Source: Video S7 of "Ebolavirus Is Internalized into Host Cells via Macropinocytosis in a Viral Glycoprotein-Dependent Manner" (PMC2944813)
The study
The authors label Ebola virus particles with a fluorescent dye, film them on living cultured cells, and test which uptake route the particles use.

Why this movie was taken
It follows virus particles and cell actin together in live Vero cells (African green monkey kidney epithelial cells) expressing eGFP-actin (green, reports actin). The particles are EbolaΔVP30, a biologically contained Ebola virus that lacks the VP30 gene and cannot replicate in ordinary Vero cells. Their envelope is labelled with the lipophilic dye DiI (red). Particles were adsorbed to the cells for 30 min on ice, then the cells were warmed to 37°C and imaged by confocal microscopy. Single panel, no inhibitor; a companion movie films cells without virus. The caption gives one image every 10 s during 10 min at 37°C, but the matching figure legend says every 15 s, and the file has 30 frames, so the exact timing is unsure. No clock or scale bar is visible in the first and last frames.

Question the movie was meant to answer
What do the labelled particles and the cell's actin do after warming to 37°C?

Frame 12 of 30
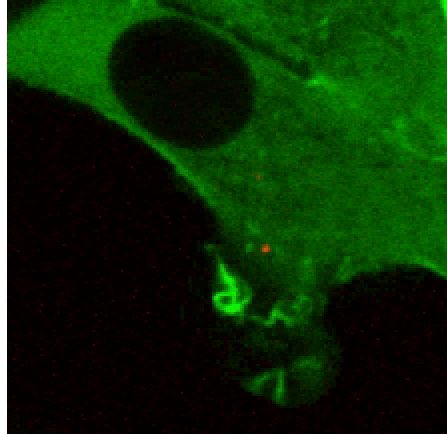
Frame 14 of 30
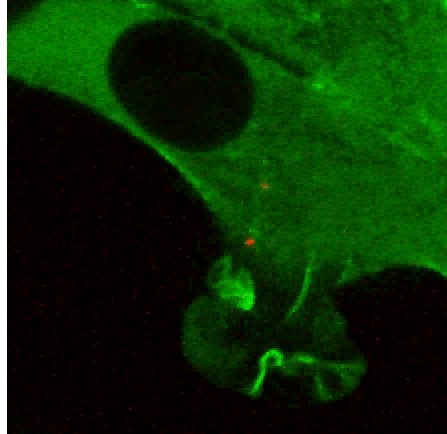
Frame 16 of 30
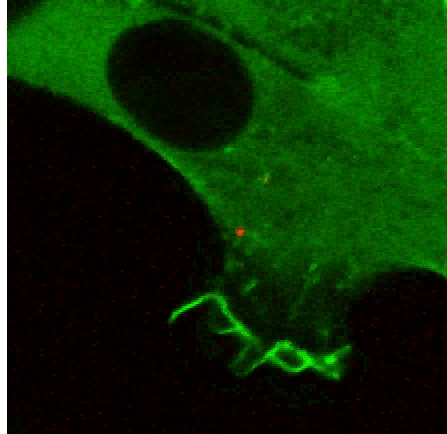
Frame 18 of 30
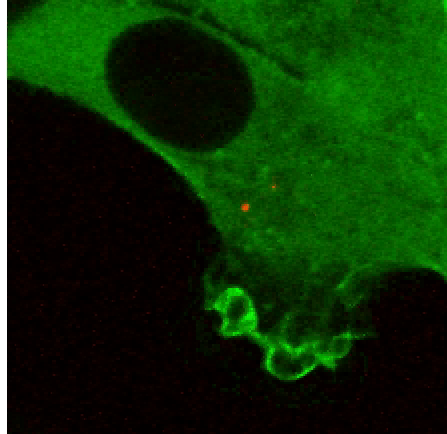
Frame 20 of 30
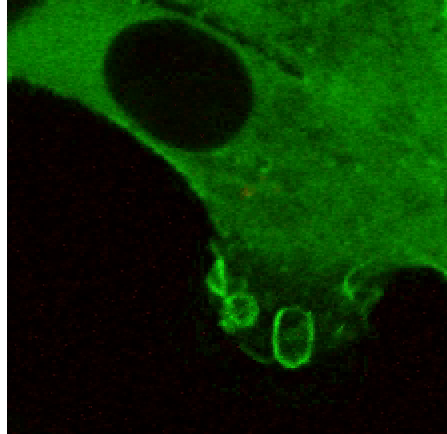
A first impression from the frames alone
The particle switches from sideways creep to inward travel as the nearby actin ring collapses. Frames: over frames 1-13 the particle creeps steadily along the protrusion's base, by about an eighth of the nucleus's length, while the nucleus stays put. The ring formed in frame 12 loses its lumen and unfolds toward the particle in frame 13. In frame 14 the particle reverses its sideways drift and steps toward that flank and inward; sustained inward travel follows from about frame 17. No DiI is inside the ring. Inference: the turn may mark a handover from surface-bound to vesicle-borne motion, helped by ruffle collapse or by uptake outside this optical section. It may also be chance, since the actin mass and particle remain separated.

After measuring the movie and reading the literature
Ebola particle turns inward; actin link unproven
In one cell, one Ebola particle crawls slowly along the ruffling edge, then abruptly turns and travels about five times faster toward the nucleus, but nothing shows that the ruffle folding down nearby causes the turn.

Stated first: the tests that would show cause could not be run. There is one turn, one bright particle and one ruffling cell, with no membrane, endosome or microtubule marker. What could be measured mostly speaks against the ruffle as trigger.

The movement itself is real (1 of 1 bright particle). Through frames 1-13 the particle creeps along the base of a ruffling protrusion at about 2 px per frame. At frame 14 it jumps 17.6 px, reverses sideways direction and starts approaching the nucleus; a change-point fit also picks frame 14. It then travels about 11 px per frame and stops beside the nucleus from frame 24: by the Fig 6H scale bar, roughly 2 um of creep and 10 um of inward travel. Nuclear drift is under 1 px, nearby texture is nearly still during the fast steps, and the dim second particle moves differently. In frames 1-3 the texture did move with the particle, so early creep may be actin-carried.

Two details need correcting. Inward travel begins at frame 14, with a pause at 16, not at 17. And the ring opens toward the particle at frame 13, but bright flank actin peaks in that frame and falls at 14-15. The particle is about 3 um from it and moves farther away.

Ruffles here fold continually. Of 3 episodes of sharp flank actin loss, 1 accompanies a turn, and 38% of frames lie within one frame of a loss. Step size does not significantly follow turnover; the nearest is p=0.057 at one lag. At frames 4-6 another ring formed and faded within 6 px of the particle, and the creep continued.

The simplest account, inferred, is transfer from an actin-rich periphery to a faster inward route, probably an endosome on microtubules. Actin signal on the particle is high early and nearly absent in frames 14-16, but it spikes at 11, had fallen by 12-13 and returns at 25-27, so this is only suggestive. Uptake may have come at frame 14, around frames 4-7 or before filming.

Companion movies cannot test coupling: the only other actin movie lacks virus. None of 8 full-length tracks in Video S1 shows the switch, and bursts in the SNX5 movie are shared drift. The paper's figure stops at frame 5 and the passages read do not describe the turn. Slow peripheral then faster inward travel is known for reovirus, and a related pattern for a coronavirus in Vero cells. What remains is one Ebola example of a known kind.

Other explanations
(a) Ruffle collapse at frames 13-15 triggers or completes uptake (about 7%). The needed test, clustering of turns around collapses over many particles, cannot be run: n=1 turn. For: coincidence within a frame; closest correlation is rho 0.36, p=0.057 at lag -1. Against: particle about 3 um from the mass; flank actin losses >25% form 3 episodes (frames 6, 14-15, 26-27), only 1 of 3 with a turn, or 1 of 2 while the particle was at the periphery; 11 of 29 frames (38%) lie within one frame of a loss; step vs turnover at lag 0 rho 0.18, p=0.35; actin loss at frame 13 ranks 17th and at frame 14 9th of 29 (whole protrusion 19th and 22nd), so neither is exceptional; frame 15 ranks 4th, after the turn. At frames 4-6 a ring formed, opened and faded much closer (6.3 px at frame 5), yet the roughly 2 px/frame creep continued.
(b) Uptake occurred around frames 4-7, when the ruffle came down beside or over the particle (local green 63 at frame 1 to 100 at frame 5), and frame 14 only marks the start of transport (about 35%, overlaps with the best explanation). Against: no visible change in motion then.
(c) Particle already internal at frame 1 (about 20%; overlaps). Not excluded: no trypsin, quencher or z-stack in this movie.
(d) Still surface-bound and carried by surface flow throughout (about 8%). Against: texture almost still during the fast steps, and it ends beside the nucleus; but a single section cannot tell above from inside.
(e) Drift, splice or particle swap (about 4%). Against: drift under 1 px, no second bright spot, flux continuous across 13->14 (5792 to 6264). A frame skip is not strictly excluded, though ruffles and dim particle evolve continuously.

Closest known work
Nearest: PMC6256031 (opened in passages): single reovirus particles (n=10) move slowly in the actin-rich cell periphery (0.06 um/s), then faster inward (0.23 um/s), with actin and microtubule labels and inhibitors; its discussion cites an influenza myosin VI-to-dynein handover. Same: slow peripheral then faster inward motion. Differs: virus, cell, clathrin entry, no ruffles; our particle is slower in both phases (about 0.01-0.02, then 0.05-0.11 um/s). Left as new: only that one Ebola particle does the like beside ruffles, n=1.
PMC6362069 (opened): PEDV in Vero cells, restricted slow motion near the membrane, then slow-fast-slow along microtubules at about 0.05-0.1 um/s. Same cell type and similar speed; no ruffles.
PMC2518865 (opened): HPV16 on the cell surface shows slow drift and directed actin-retrograde transport before entry. Same: actin-linked surface movement; differs: filopodia, no such inward switch in passages read.
PMC2940741 (opened): Ebola VLPs associate with actin, Arp2 and VASP and enter by a macropinocytosis-like route; passages read show no tracks.
PMC8355319 (abstract only): macropinosomes from colliding ruffles by lattice light sheet; no virus.
PMC5481797 (abstract only): closure/collapse of circular dorsal ruffles; no particle.

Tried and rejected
Stage or cell drift as cause (rejected). Local flow and co-motion of the dim second particle for the turn (rejected; dim track is rough; flow not rejected for the creep of frames 1-3). Step size vs actin turnover at lags -2 to +2: rho 0.18-0.36, none below p=0.05, nearest p=0.057 at lag -1, no multiple-test correction. Automatic lumen counting at a threshold of 100 missed the frame-4 and frame-12 rings visible by eye, although it found those at frames 16-19; not used as evidence. Apparent fast bursts in Video S5: two separate particles moved together (relative step 0-4 px while each moved 9-13 px), so drift, not a switch. A first S5 tracking attempt failed for the bright particle and was redone. S3 long tracks look like possible mislinks and were not interpreted.

